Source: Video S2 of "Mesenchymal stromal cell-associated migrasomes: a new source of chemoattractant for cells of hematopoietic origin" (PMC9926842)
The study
The authors culture plastic-adherent primary mesenchymal stromal cells (MSCs) from the bone marrow of healthy human donors and ask whether they make migrasomes, membrane structures up to about 3 µm across that were described earlier in other cell types. They also examine the composition of such structures and how blood-forming cells respond to them.

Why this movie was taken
It is part of the basic description of untreated MSCs, cultured alone on fibronectin-coated glass for 24 h before imaging. It is a single-panel, label-free phase-contrast recording (widefield microscope, 20x objective, 37 °C, 5% CO2), with no fluorescent marker. The printed clock, top right, is in minutes and runs from 0 to 630 over about 63 distinct frames, so about 10 min per frame; the Methods state 15-min intervals, and the figure legend a 12-h recording. Scale bar 50 µm.

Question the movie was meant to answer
How do the MSC and its surroundings change over several hours, and do any structures form, change or disappear on the substrate; if so, where and when?

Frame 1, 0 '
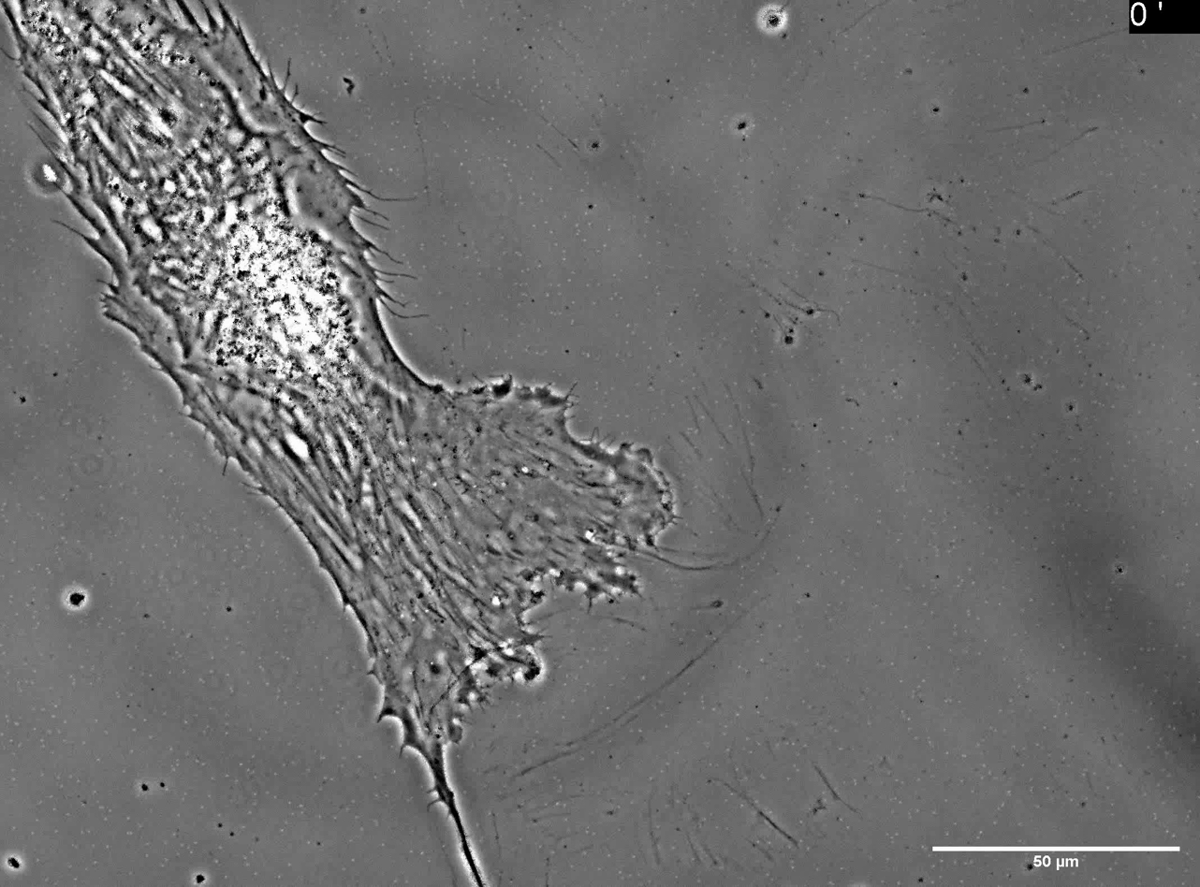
A bone-marrow stromal cell grips fibronectin through integrin adhesions and, as is known for such cells, crawls by pushing out actin-rich lamellipodia while myosin pulls the rest of the body along stress fibres. Where its edge withdraws but adhesions hold, membrane is drawn into thin retraction fibres. In other migrating cells, migrasomes swell on these fibres, mostly at their forks or tips, and are left on the substrate [PMC11473597], and the movie asks whether MSCs do the same.

At the start the cell is well spread and elongated. A thick region packed with granules and vesicles lies beside the nucleus, on the side of the lamella, and long parallel striations, probably stress-fibre bundles, run along the cell's axis. A broad, thin lamella fans out from one flank with a ragged, phase-dense rim that suggests ruffling, though one frame cannot show whether it is advancing. The concave edges carry short spikes, as expected where membrane is pulled between adhesions, and the cell tapers into a narrow process.

The glass beyond the lamella already carries fine, partly curved fibres, some with dark dots along them or at their ends. This cell, or another, has probably withdrawn from there during the preceding 24 h. The dots could be migrasomes, but one frame cannot separate them from other vesicles or debris.

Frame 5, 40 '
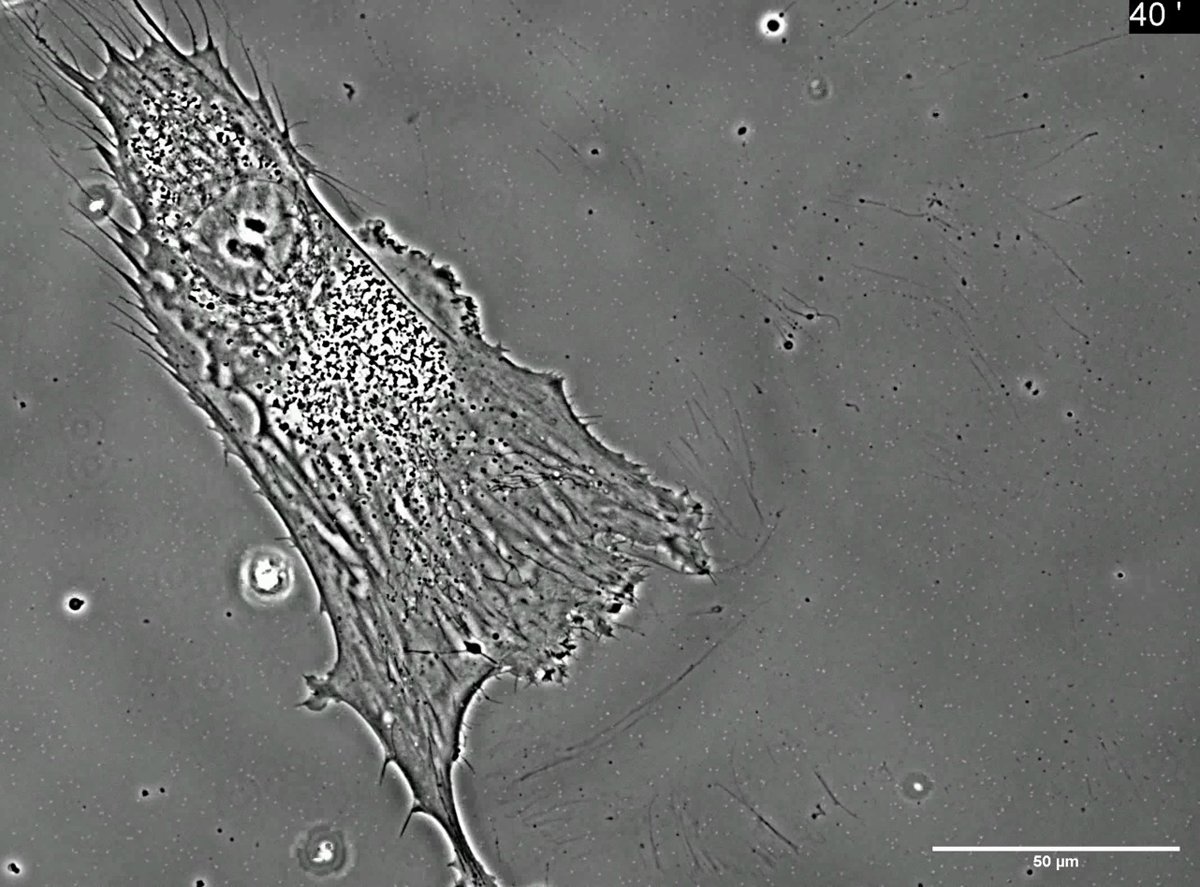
The stromal cell is crawling toward its broad lamella, and the body is catching up with the front. The nucleus, with two dense nucleoli, moves about 25 µm forward between 10 and 40 min, most of it after 20 min. The granule-rich region travels ahead of it.

Myosin contraction probably draws the rear in while adhesions release unevenly. The trailing end narrows into concave arcs, with long retraction fibres anchored behind it and along the flank. None yet carries a clear swelling, so these are sites where migrasomes could form, not evidence that they have.

Protrusion is exploratory. A lamella spreads along the narrow process by 20 min, then shrinks back by 40 min, leaving taut, pointed edges. The main lamella narrows to a wedge whose tip advances modestly, while a new ruffle opens on the flank ahead of the nucleus. The older fibres beyond the front mostly persist.

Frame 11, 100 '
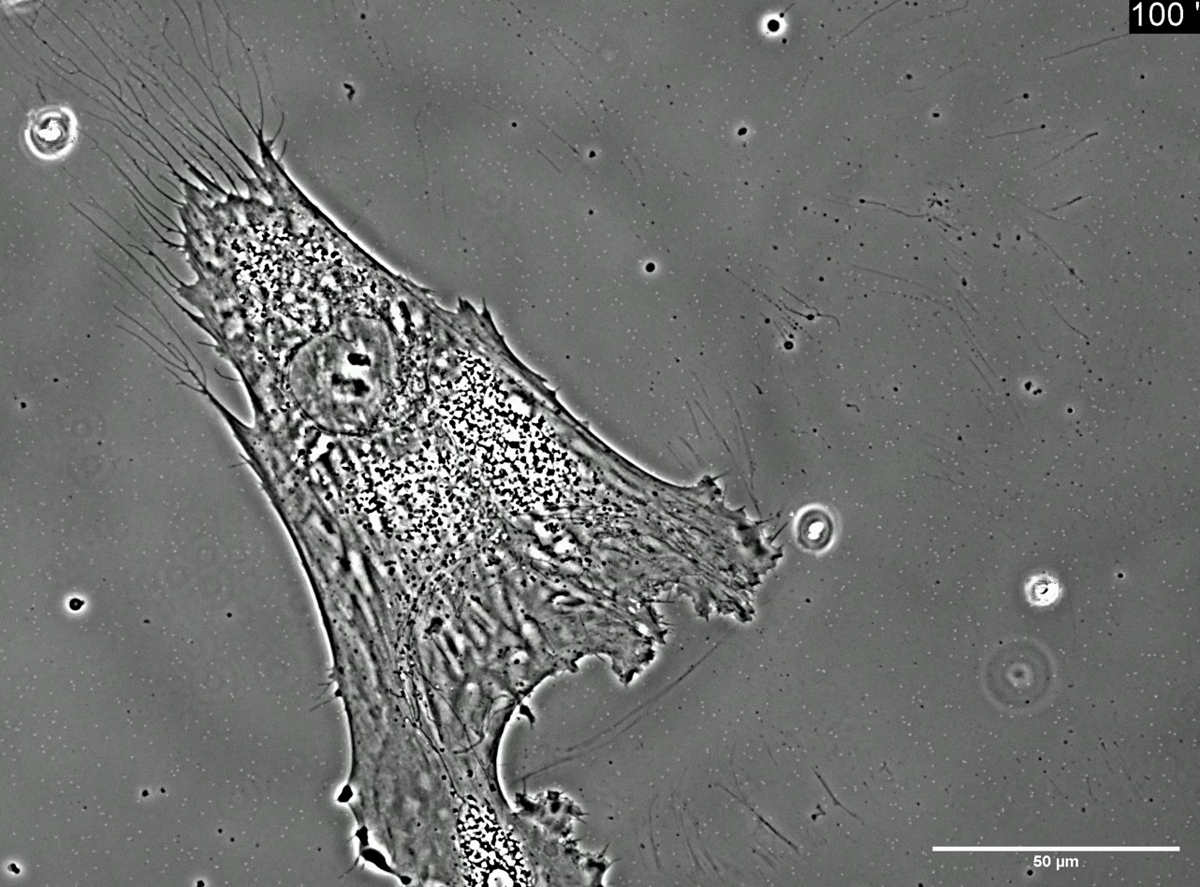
The stromal cell keeps translocating, now with its rear outpacing its front. The nucleus advances steadily, about 35 µm in the hour, and the trailing edge withdraws a similar distance, while the main wedge tip gains only about 15 µm. The body therefore shortens, as expected if myosin contraction draws it toward a better-anchored front. The flank ruffle collapses, briefly reappears near 80 min, and fails, so protrusion there does not stabilise.

Behind the cell, retraction fibres lengthen into parallel, sometimes forked strands tens of micrometres long. Along the rear flank their tips hold position while the edge moves away, so they are drawn out from persistent attachments. They carry at most sub-micrometre knots, with no convincing swelling. A few short fibres on the opposite flank vanish, through reabsorption or detachment.

A granule-packed mass enters the narrow process from beyond view at 80–90 min, while the process widens and ruffles. Long dark threads, perhaps mitochondria, run unbroken from the cell body along the process, so this is probably the cell's own cytoplasm being drawn back. A second cell arriving cannot be fully excluded. The older fibres ahead persist.

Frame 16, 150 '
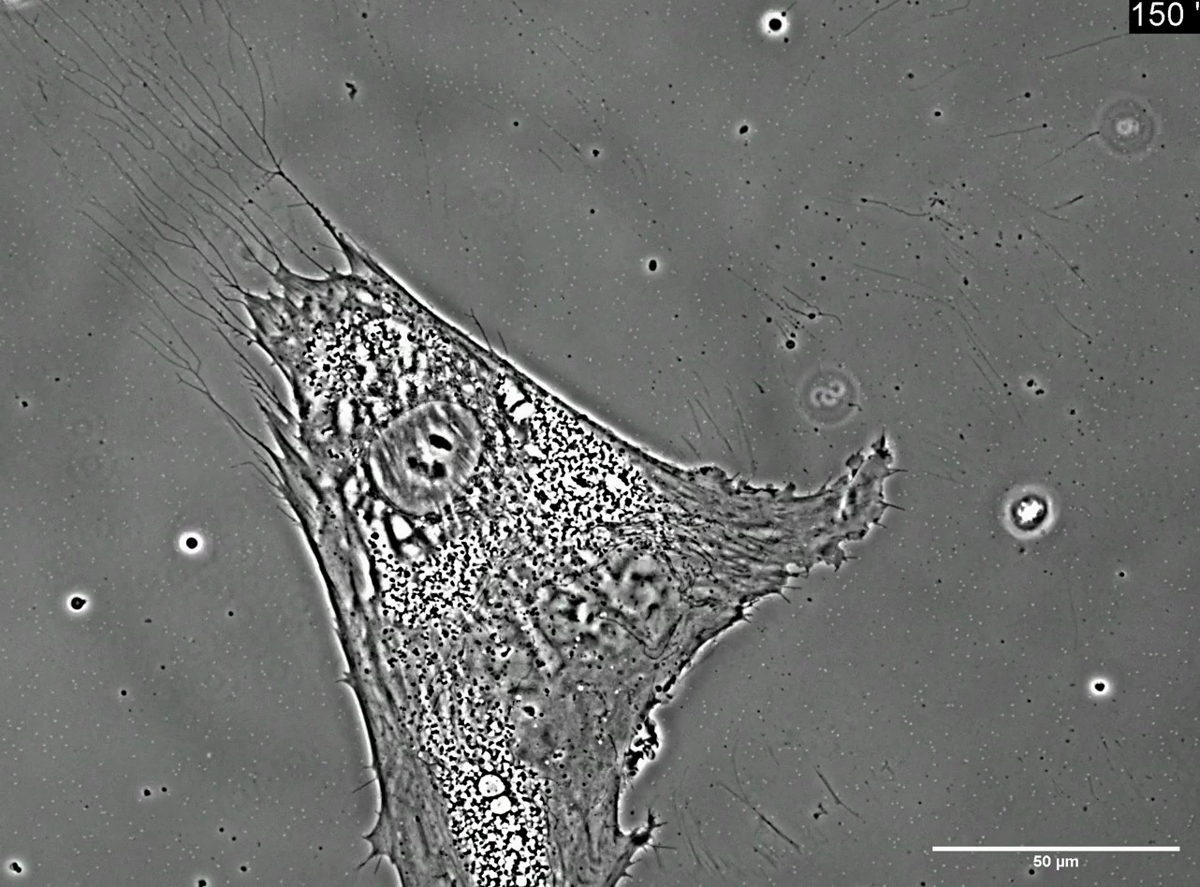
The stromal cell has reversed the earlier imbalance: its front now gains about 30 µm in 50 min, while the nucleus and rear edge each advance a little under 25 µm. The wedge narrows and bends into an arm with a ruffled, spiky tip, probably actin protrusion confined to one small front.

The rear releases in steps. By about 130 min one trailing corner has pulled away from its anchor, leaving a thick strand that ends in a forked node and branches into older fibres. A row of sub-micrometre beads appears beside the node, as if a thin tether had broken and pearled; other cells form such bead strings on broken fibres within minutes, whereas migrasomes take hours [PMC11473597]. The node is still drawn out by its branches, so a pinned attachment explains it better than a migrasome. The lengthening fibres show small knots but no convincing swelling.

A thin sheet fills the notch between front and narrow process, spreading over the old fibres there. Meanwhile the vacuole-bearing granular column moves about 20 µm toward the main body, and granules now bridge the two. With one nucleus in view and no boundary between the parts, this looks like the process drawing its contents back.

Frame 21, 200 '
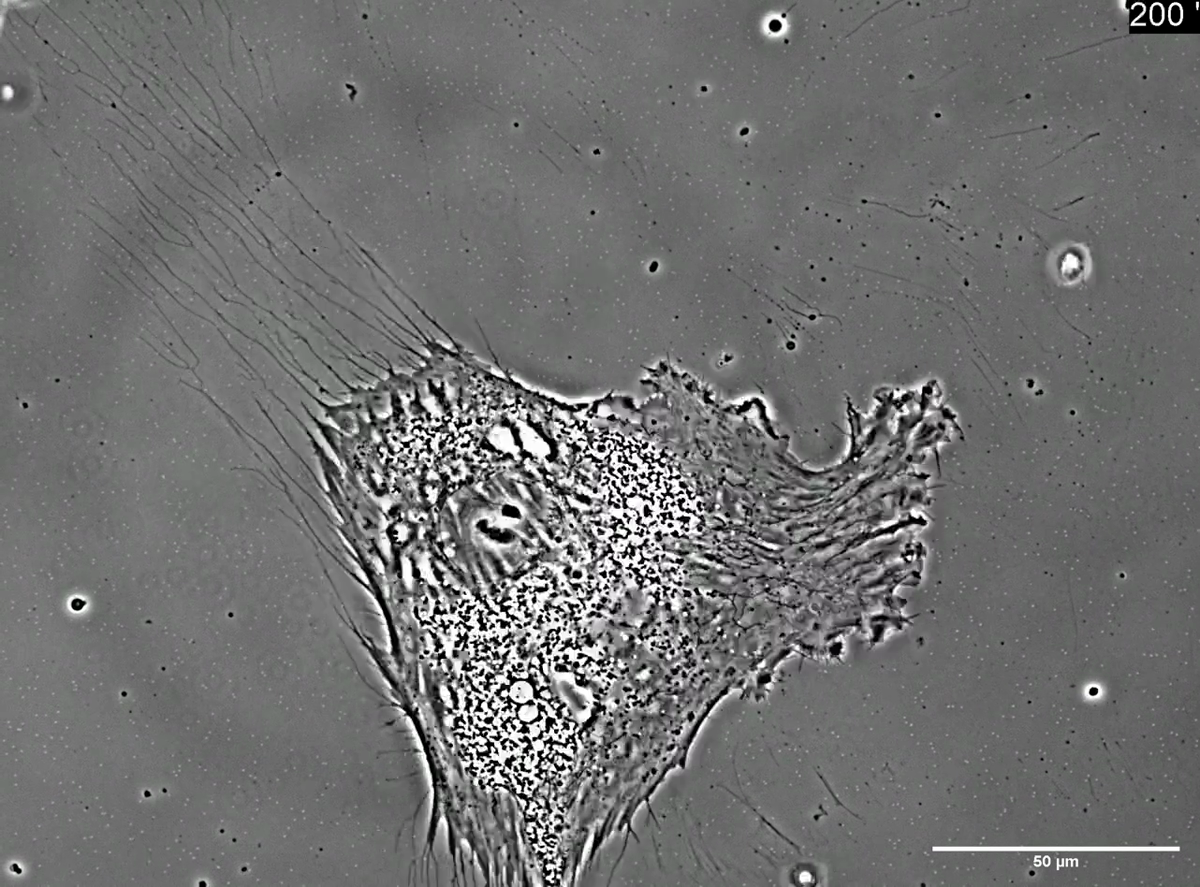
The stromal cell now widens its front while the body keeps closing on it. From about 170 min the narrow arm forks, and by 200 min its lobes merge into a ruffled fan roughly twice as wide but only 10–15 µm further forward. From 180 min a new lamella grows on the adjoining flank over old fibres. Actin assembly has probably spread along the edge instead of staying at one tip.

The nucleus advances about 20 µm and the rear about 25 µm, drawing out more parallel retraction fibres. The former thick strand thins and beads. Its node stays put and rounds into a body about 1.2 µm wide, so membrane is collecting at a pinned fork. On fibres exposed an hour or more earlier, a second body becomes distinct near 180 min and reaches about 1.2 µm by 200 min, and a knot on another fibre thickens. These are the first swellings that grow in place, as early migrasomes should.

The vacuoles move another 20 µm inward, their granules merge with the main mass, and the process narrows, leaving spikes along its sides. One clear nucleus and no boundary fit a single cell retracting its process.

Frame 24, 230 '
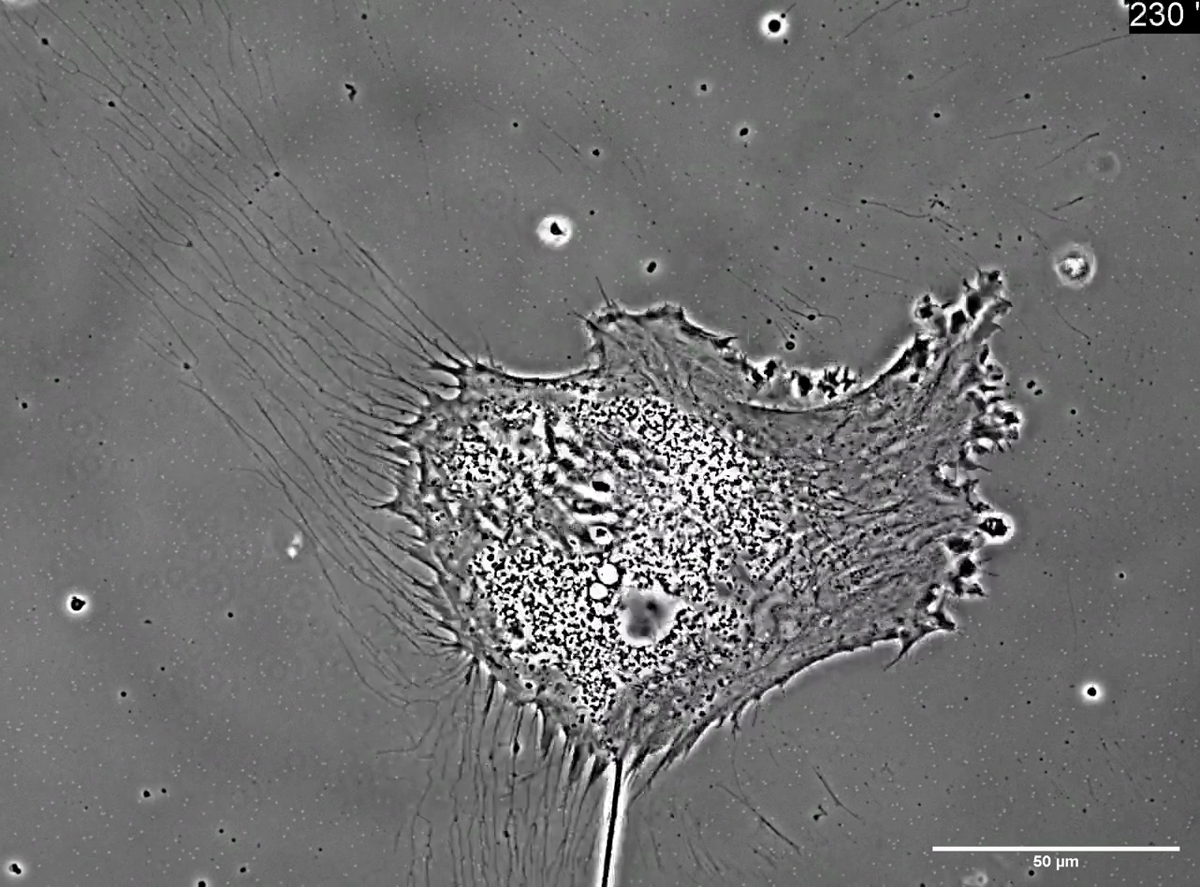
The stromal cell is now withdrawing its narrow process outright. Between 200 and 230 min the granules drain about 30 µm into the body, two round vacuoles travel with them, and the process collapses into a straight, phase-bright cord. The cord is probably a taut remnant still anchored beyond view.

Myosin contraction probably pulls both this process and the rear inward: the nucleus and rear edge each advance a little under 20 µm. The rear becomes a scalloped arc between pinned points, and a second set of parallel retraction fibres is drawn out beside the cord, pointing along the process's path.

Meanwhile migrasome-like bodies grow on the older rear fibres. The knot noted on one reaches about 1.5 µm, and two fibre forks that were bare at 200 min each carry a round body of about 1.3 µm by 230 min. Their place at forks and stepwise growth favour membrane swelling over settled debris. A dark swelling on one new fibre near the edge is less clear.

The front advances about 10–25 µm unevenly, with thick ruffles along its rim, while its flank lamella spreads and the notch between them fills in.

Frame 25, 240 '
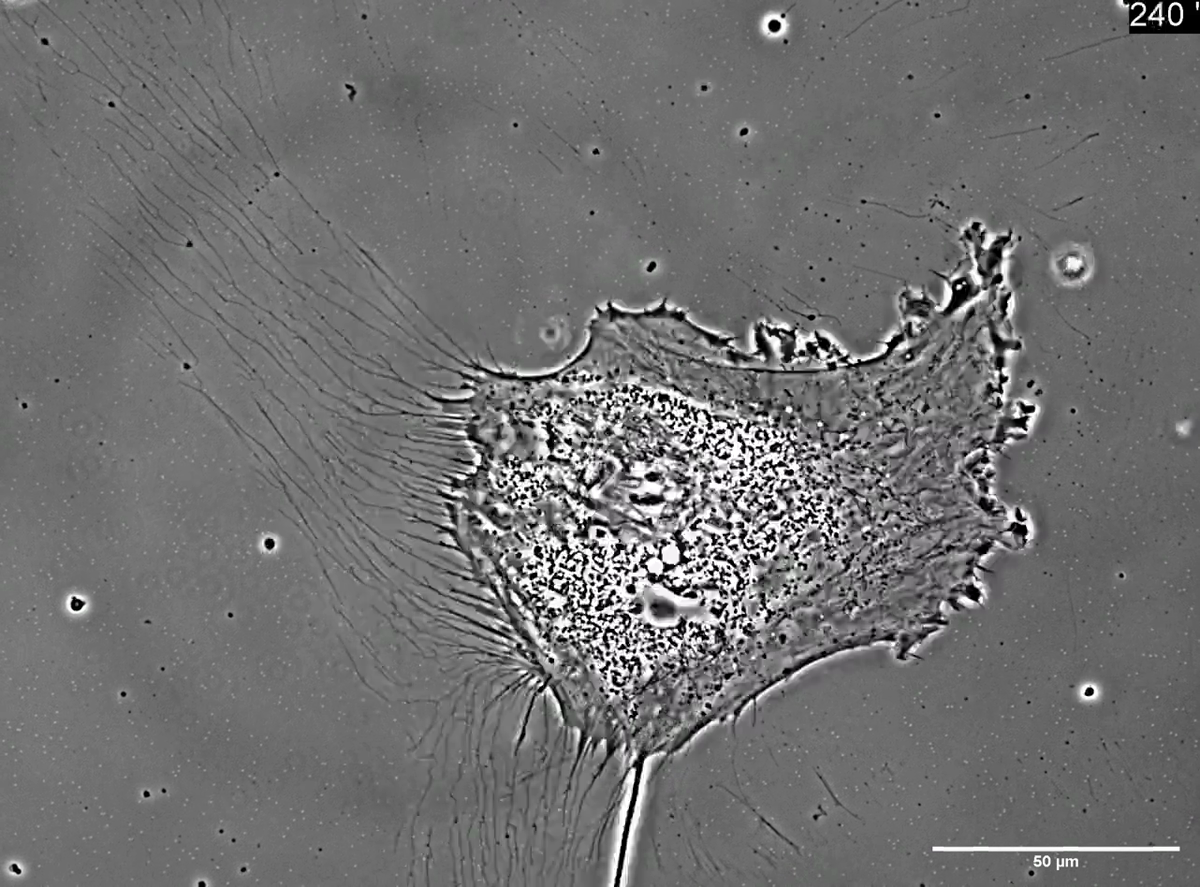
The stromal cell is in a contraction-led step: its rear edge and nucleus each move about 10 µm in 10 min, faster than their average over the previous half hour. The front gains about 10 µm at its upper corner but only a few micrometres elsewhere. The granules and two vacuoles shift forward with the nucleus, so the contents move as a unit, probably under myosin tension.

The scalloped rear becomes a comb of closely spaced, nearly parallel fibre roots. Their outer parts stay put, which fits new fibre being drawn out at the retreating edge. The cord stays taut and swings sideways with its base, consistent with a distant anchor.

The swelling I noted on a new fibre near the edge is no longer distinct; that fibre now looks like a thick, tapered spike, which weakens it as a migrasome candidate. The bodies at the older forks hold their place and widen slightly, to about 1.4–1.5 µm, so growth continues well away from the cell edge. Ruffles keep remodelling along the front and flank.

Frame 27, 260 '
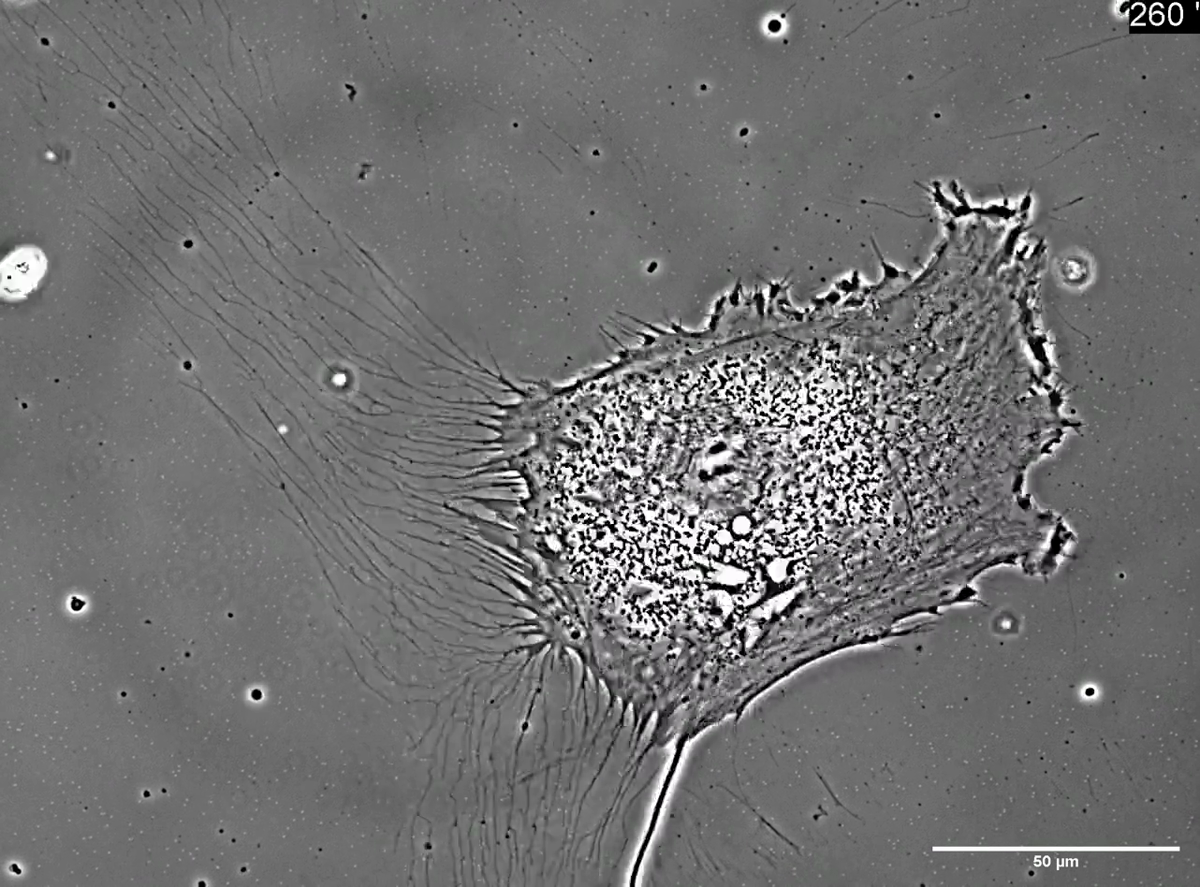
The stromal cell keeps drawing its body forward. The nucleus advances about 15 µm in 20 min at an even pace, while the rear edge gives up about 12 µm and the front gains only 6–9 µm. Myosin contraction against retained rear adhesions would explain why the edge breaks into thick, tapered roots, each continuing into a fibre whose outer part stays put.

The bodies at the older forks reach about 1.8 µm. Two more appear at junctions of fibres exposed 30–50 min earlier, one beside the old process path and one on the rear field, and both are 1.3–1.5 µm wide by 260 min. This is probably migrasome growth spreading along the cell's trail. Near the edge, the tapered spike thins into a fibre with a dark bead, 1–2 µm wide, that holds its place from 250 to 260 min without clear growth; it could be a pinned knob of cytoplasm.

After 250 min the rearward lobe of the flank lamella collapses, leaving spikes, while ruffles fill the hollow ahead, so protrusion shifts forward. Beside the two round vacuoles, one irregular clear compartment elongates and several appear by 260 min, perhaps swelling macropinosomes or endosomes, or simply spaces opened by cytoplasmic strain.

